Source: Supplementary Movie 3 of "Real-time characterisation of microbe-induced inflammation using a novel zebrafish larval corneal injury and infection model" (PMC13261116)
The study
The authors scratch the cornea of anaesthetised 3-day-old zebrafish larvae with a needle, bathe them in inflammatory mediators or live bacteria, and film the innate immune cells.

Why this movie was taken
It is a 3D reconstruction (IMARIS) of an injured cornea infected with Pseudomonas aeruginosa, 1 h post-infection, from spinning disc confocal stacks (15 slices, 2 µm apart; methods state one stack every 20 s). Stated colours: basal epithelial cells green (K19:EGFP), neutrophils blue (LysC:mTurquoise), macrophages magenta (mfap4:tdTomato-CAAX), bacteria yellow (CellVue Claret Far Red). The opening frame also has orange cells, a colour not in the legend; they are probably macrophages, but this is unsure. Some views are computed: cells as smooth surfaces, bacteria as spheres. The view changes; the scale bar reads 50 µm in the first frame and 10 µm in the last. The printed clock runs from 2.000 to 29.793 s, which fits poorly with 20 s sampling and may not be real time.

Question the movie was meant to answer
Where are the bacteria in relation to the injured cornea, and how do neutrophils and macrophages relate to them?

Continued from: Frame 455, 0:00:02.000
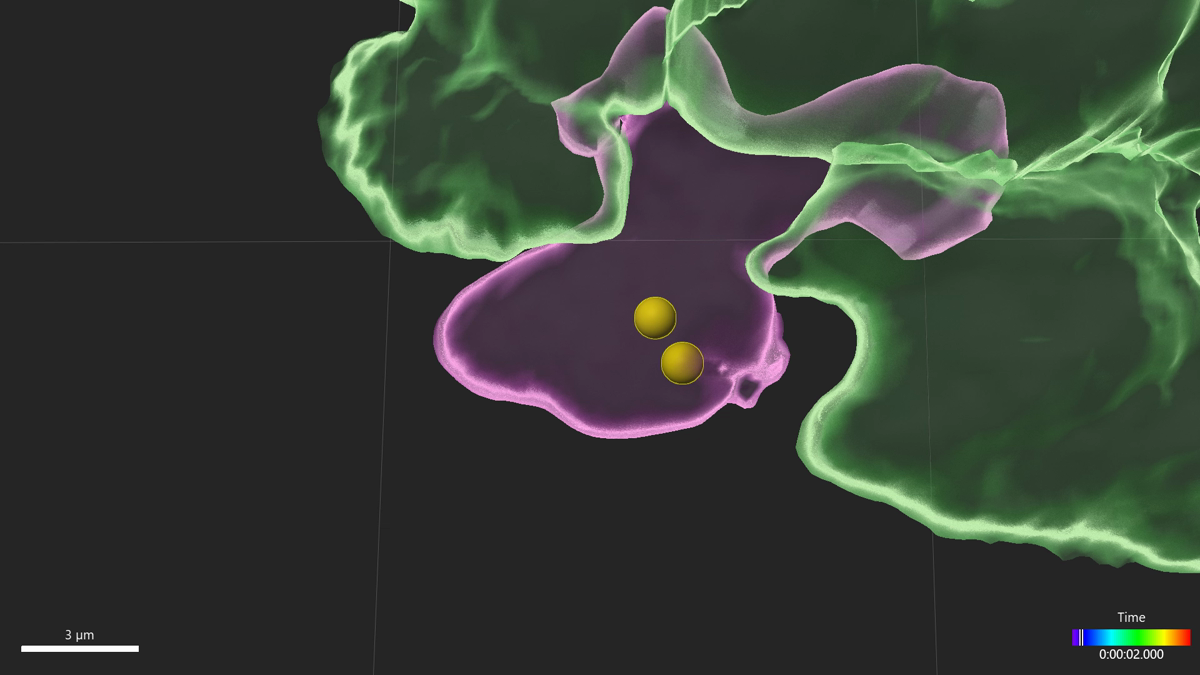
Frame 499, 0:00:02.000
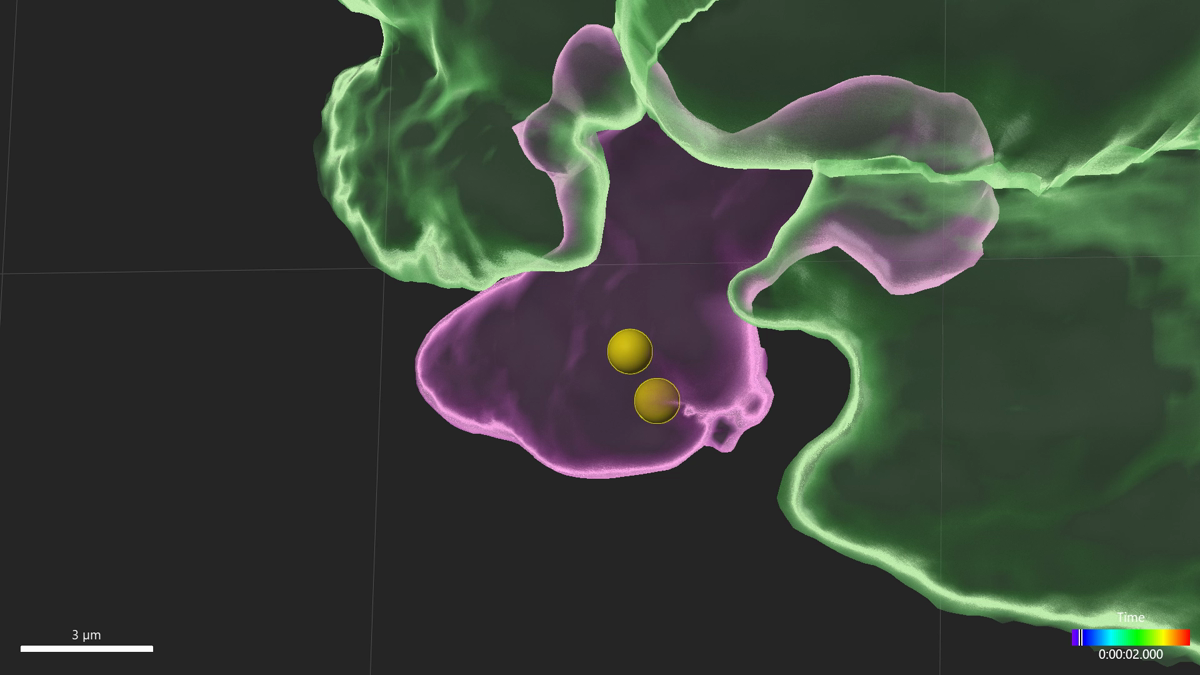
The infection is still held at one moment, so the macrophage has neither moved nor engulfed anything on screen, but a slight change of angle shows more of how it relates to its bacteria and to the epithelium. The two bacteria stay a little under 2 µm apart, judged against the cell's width in the wider views, and keep nearly the same places inside its outline, so engulfment remains the likeliest reading. They now look less alike, however. The one beside the frill takes on a stronger tint, and a thin spur of macrophage surface reaches its edge, so some membrane probably lies in front of it, as in a phagosome or a closing cup. The other stays untinted and could be stuck to the surface or exposed where the cell meets the edge of the imaged volume.

Beyond the neck, the macrophage's upper end now shows as a rounded double knob through the adjoining basal cell. It shifts against the cell border as the angle changes, which supports a true difference in depth and a protrusion extending behind that cell.

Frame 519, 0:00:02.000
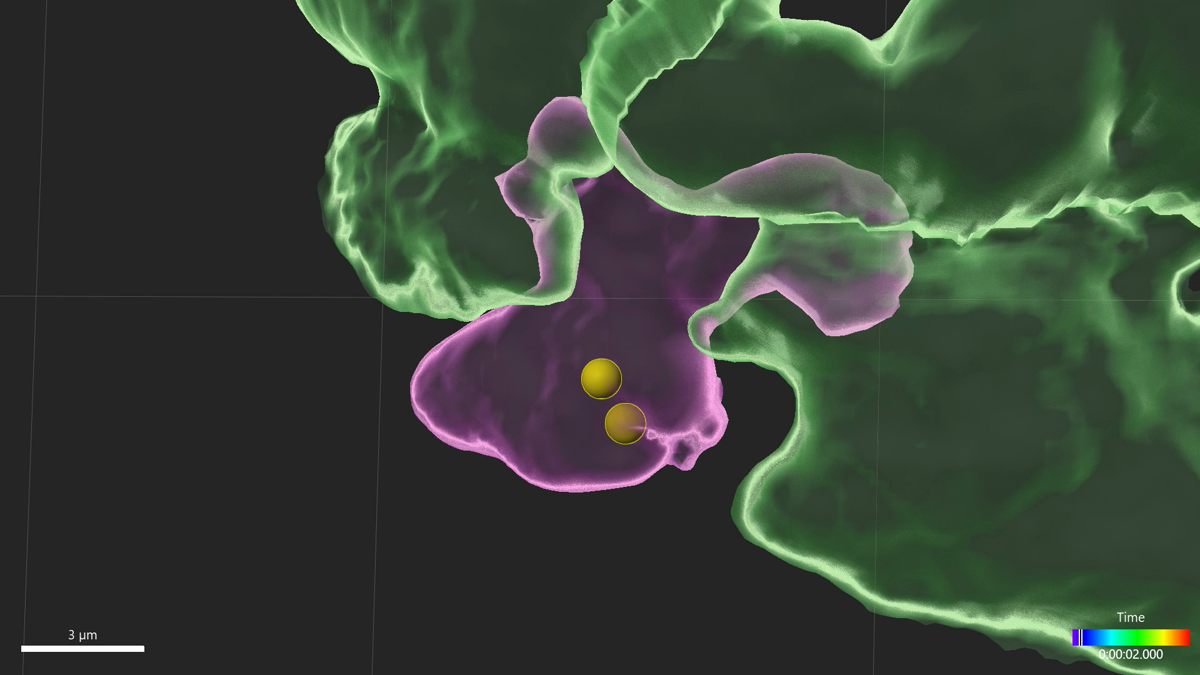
The infection is still held at one moment, so the macrophage has neither moved nor taken up more bacteria; the view only pulls back and tilts slightly. The two bacterial spheres keep their places inside its outline, and the spur still meets the tinted one, so partial or complete engulfment remains likeliest.

One earlier assumption needs loosening: I counted two separate bacteria, but each sphere only marks a detected spot. *Pseudomonas* rods are typically 1-3 µm long, so spots whose centres lie a little under 2 µm apart could be a dividing pair or even two parts of one rod.

The border between the two basal cells now crosses nearer the upper edge of the macrophage's side lobe, a small shift that supports the lobe lying at a different depth, probably behind both cells. Nearby, a basal-cell side wall opens into a broad face, again showing that thick borders reflect cell height and tilt rather than injury.

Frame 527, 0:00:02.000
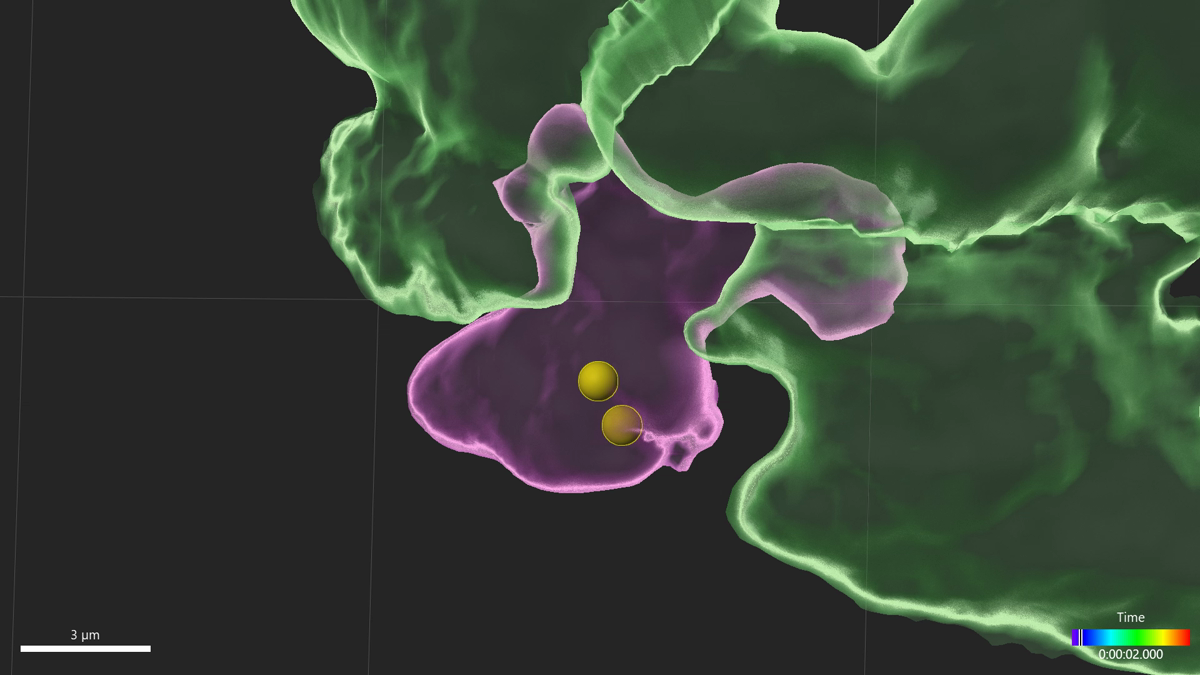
The infection is still held at one moment, so the macrophage has neither moved nor changed its hold on the bacteria. Both bacterial spots keep their spacing and their places inside its outline, and the spur still meets the tinted one. Partial or complete engulfment therefore remains the likeliest reading, without new support.

The slight tilt adds only a hint about the macrophage's posture. Its upper knob and side lobe slide a little toward its rounded body, while the body, the bacteria and the nearby basal-cell margin barely shift. The cell therefore probably slants in depth, with its body at the epithelial margin and its two extensions at another level, likely behind the basal cells. A phagocyte could use such a shape to probe the tissue while handling bacteria at its edge.

The scale bar lengthens although the cells do not enlarge, so close-up sizes are best taken from the wider views, where this macrophage measures about 18 µm across including its side lobe.

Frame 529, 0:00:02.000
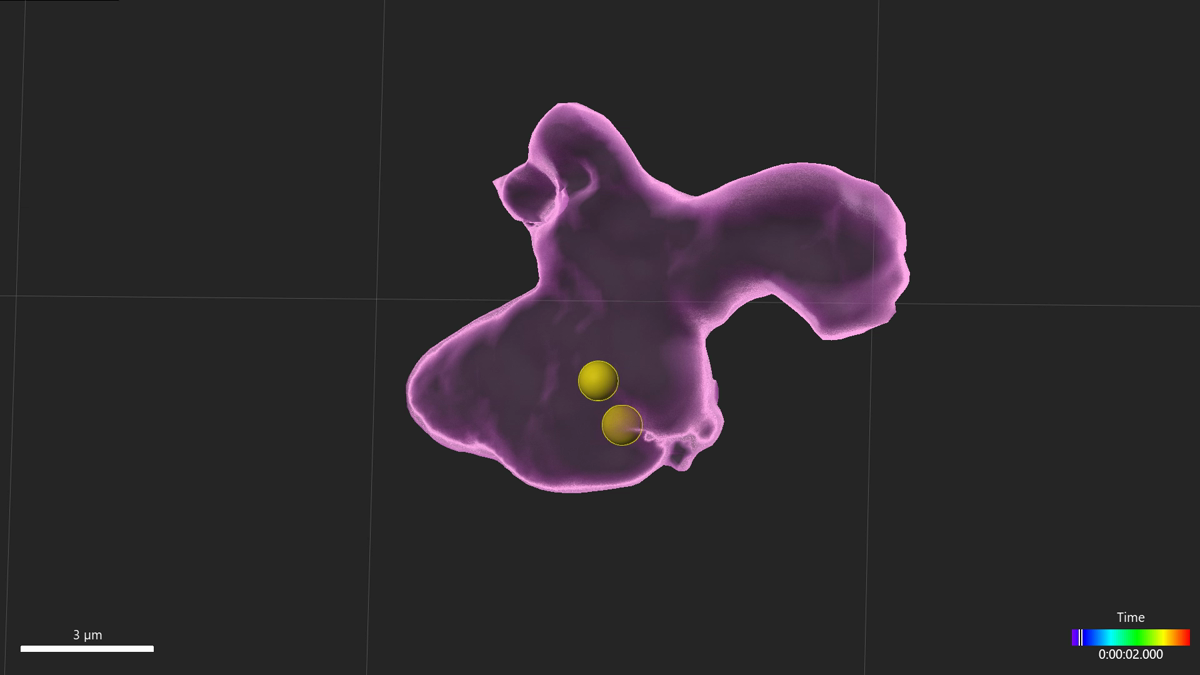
The infection is still held at one moment: the basal cells have been hidden from the model, not lost, so the macrophage can be seen whole. Its body, upper end and side lobe are one continuous cell, about 18 µm across by the wider views, confirming that the parts seen through the K19 surface belong to it. Such a branched shape is typical of a macrophage exploring tissue, although no movement is shown.

The two bacterial spots keep their places, and the tint on the one beside the spur remains without the epithelium. The tint therefore comes from macrophage surface, favouring partial or complete engulfment of that bacterium; the untinted one remains less certain.

My earlier "double knob" needs correcting: it is a rounded upper end plus a smaller, rimmed pocket about 2 µm wide. The pocket could be a membrane cup or ruffle, but it holds no bacterial spot and may be a surface-modelling artefact. The neck is also partly real, since the cell itself narrows there.

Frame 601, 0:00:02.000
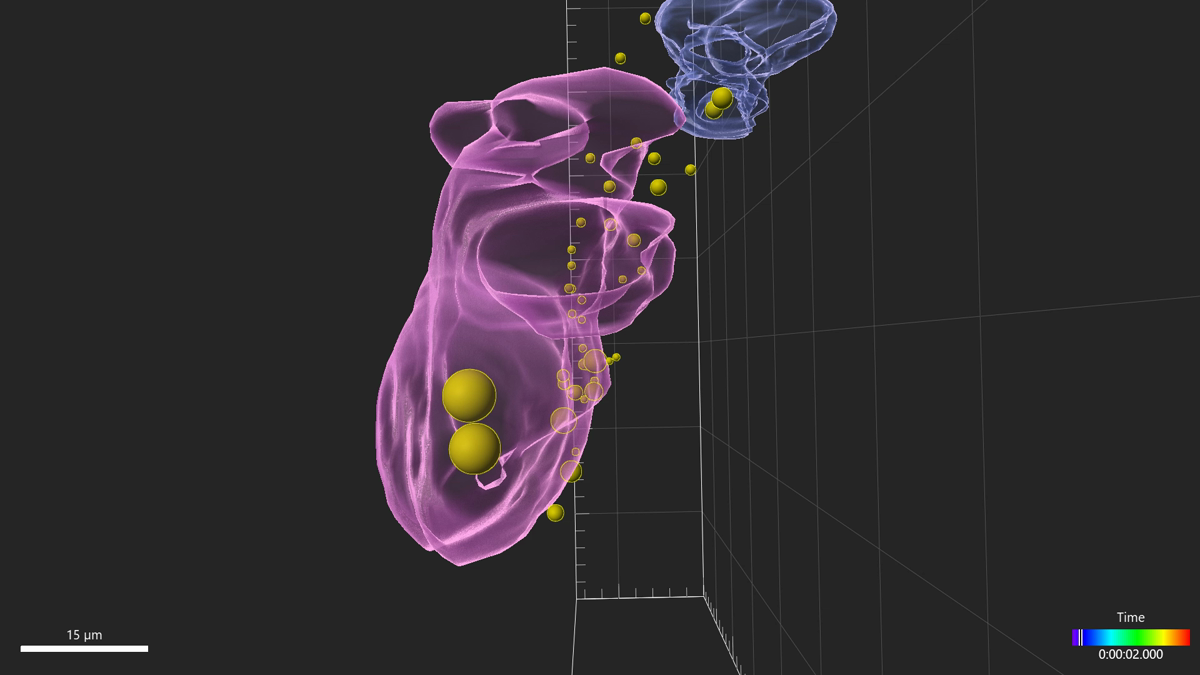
The infection is still held at one moment, so no phagocyte has moved, but swinging round to the macrophage's side is the strongest test of uptake so far. Its two bacterial spots stay inside its outline through the turn, while bacteria that stood clear of the cell pass behind it. That favours partial or complete engulfment of both, although attachment to a concave surface remains possible. The tint on the spot near the spur comes and goes, and the passing bacteria become tinted too, so tint alone is weaker evidence than I said.

The macrophage proves deep and many-lobed; the "pocket" is a short, blunt projection seen end-on. Open-looking rims suggest its surface may be cut at the imaging limit.

Beyond it, a neutrophil holds two bacterial spots within its narrow end over the last part of the turn, suggesting contact or uptake.

The scale bar grows fivefold while the cell stays similarly large on screen, so sizes cannot be read from the bar during this turn.

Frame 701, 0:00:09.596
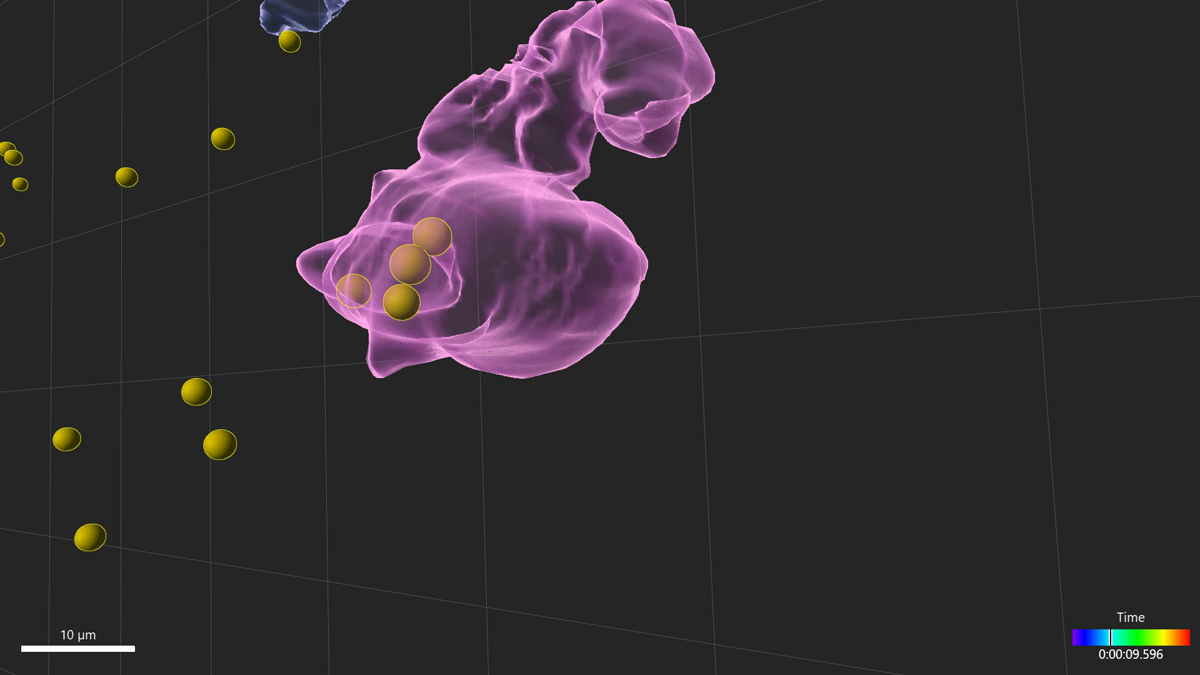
The clock finally advances, and the macrophage actively remodels. Its surface and the bacterial spots hold still between whole clock numbers and change at each one, so the clock probably counts imaging stacks. At the stated 20 s per stack, the seven steps here would take a little over 2 min, a plausible time for the actin-driven protrusion and retraction that probably underlie them.

At first the cell's body, side lobe and upper end are broad. At 3, in almost the same view, the side lobe has stretched and the body narrowed; by 6 the cell is compact, and by 9 a rounded body trails a long, lumpy arm ending in a lobe. Some of the later difference could come from the changing view, and the arm could be a second macrophage.

The two bacterial spots draw apart to about twice their spacing at 3, then lie closer again at 6, so they are probably separate bacteria, not parts of one rod as I suggested. At least two spots lie inside the reshaping cell at every step, strengthening the case for uptake. The number inside the outline runs 2, 2, 3, 2, 2, 2, 3, 4 from step 2 to step 9, so the four at the end may reflect overlap or changing detection and do not by themselves show new captures. Other bacteria nearby remain free.

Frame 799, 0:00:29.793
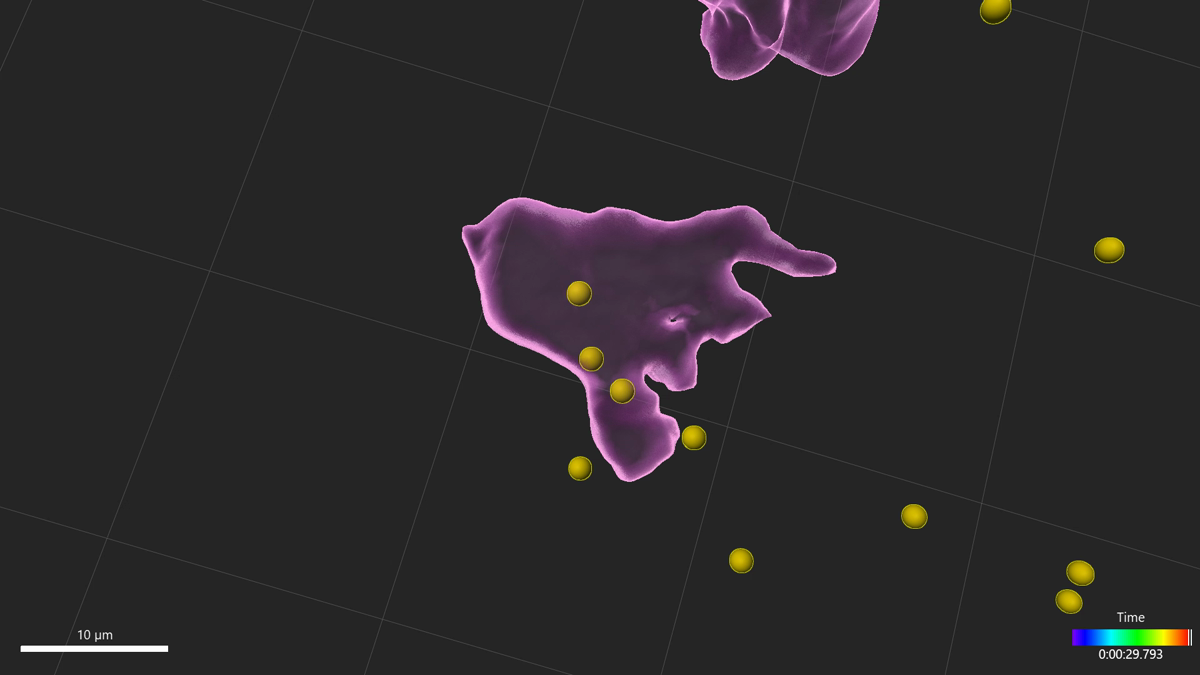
The macrophage keeps remodelling while holding its bacteria, changing once per whole clock number: 20 steps, or nearly 7 min if stacks are 20 s apart. Its shape in mid-interval is confounded by the turning view, but late on the view is nearly steady and the change looks real. A broad cell becomes a long, branched one by 26, then its upper arm draws in, its body spreads into a triangular sheet and thin projections extend. Actin-driven probing probably underlies this. The upper arm joins the body wherever both are seen, weakening my idea of a second macrophage.

Four bacterial spots lie within its outline from 18 to 26, except at 21, when only three are detected. From 23 to 26 they shift with the reshaping cell, some by several micrometres, while two bacteria just outside keep their spacing and places, strongly favouring uptake or firm attachment. From 27 three remain and the fourth is no longer detected. Another spot comes to lie under the lower lobe, but it slides against the cell as the view turns, so it is probably behind the cell. The two spots beyond the lobe at the end are the free bacteria already there, not bacteria let go. Killing is not shown.

A neutrophil crosses the macrophage's body at 20 to 21 and moves beyond its lower edge. The spot in its outline at 22 is one of those stationary free bacteria, which it leaves behind, and the macrophage keeps its four spots, so neither uptake nor handover is seen. It then shrinks to a small piece and is gone by 28, probably having left the imaged depth.

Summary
The corneal epithelium normally keeps bacteria out; a scratch can admit them and recruit neutrophils and macrophages. About 1 h after infection, at clock 2.000, three LysC neutrophils and several mfap4 macrophages are already on the cornea while most bacteria remain free. The long opening holds this one moment, so changes there come from the viewpoint. Bacteria concentrate at one corner of the K19 sheet, with no phagocyte among them. A marginal macrophage about 18 µm across squeezes between basal cells, probably extending beneath them, with two bacterial spots inside its outline.

The cells then change only at whole clock numbers, so the clock probably counts stacks, and steps 2 to 29 would last about 9 min at the stated 20 s. The macrophage goes from broad to compact to long-armed by step 9, and ends spread with thin projections. Between two and four spots lie within it; four do so at most steps from 18 to 26, moving with the cell while neighbouring free bacteria stay put. A neutrophil crosses it and leaves without visibly taking bacteria. Actin-driven probing and phagocytosis probably explain this, but killing is not shown.

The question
The movie answers partly. The face-on epithelial views at 2.000 show bacteria over or within the basal sheet, around its margin and densest at one corner. The wound itself is never identified: gaps may be unlabelled cells, and the faint dye band is only a possible scratch. In the paper's Movie 2 a large injury gap nearly closes within about 3 min, so an open wound need not be expected at 1 h. Neutrophils and macrophages lie mostly away from the dense patch. The close-ups and side turn at 2.000, and the joint movement of cell and spots from 23 to 26, strongly favour uptake or firm attachment by one macrophage. Neutrophil association is weaker: two spots stay within one neutrophil's outline during the turn at 2.000, but the later passing neutrophil merely overlaps a free bacterium and leaves it behind. Surface rendering cannot fully separate engulfment from attachment, and one followed cell cannot represent all phagocytes.

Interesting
First, the densest bacteria lack phagocytes and surround rounded K19 pieces. *Pseudomonas* may favour damaged sites, as in airway epithelium (PMC10062669), or phagocytes may not have arrived yet; in the infected cornea of the paper's Movie 4, bacterial clusters lie among phagocytes by about 1.5 h. The pattern is clear here, its cause a guess. Dead-cell dye, adhesion mutants and phagocyte counts over several hours in many larvae would test it.

Second, the macrophage threads between basal cells at the labelled margin, perhaps reaching bacteria through or beneath the epithelium. I am moderately sure of the depth difference, but not of the route, because the margin may be a labelling or imaging limit. Markers for superficial cells and basement membrane, with raw orthogonal sections, would show it.

Third, the number of spots inside the macrophage flickers between two and four from one stack to the next, so counts alone cannot show capture or release. No transfer to the passing neutrophil is seen, and the bacteria just outside at the end were free before. The dye may also outlast bacterial death. Tracking raw stacks of bacteria carrying a pH-sensitive dye and a viability reporter would separate uptake, loss and killing.

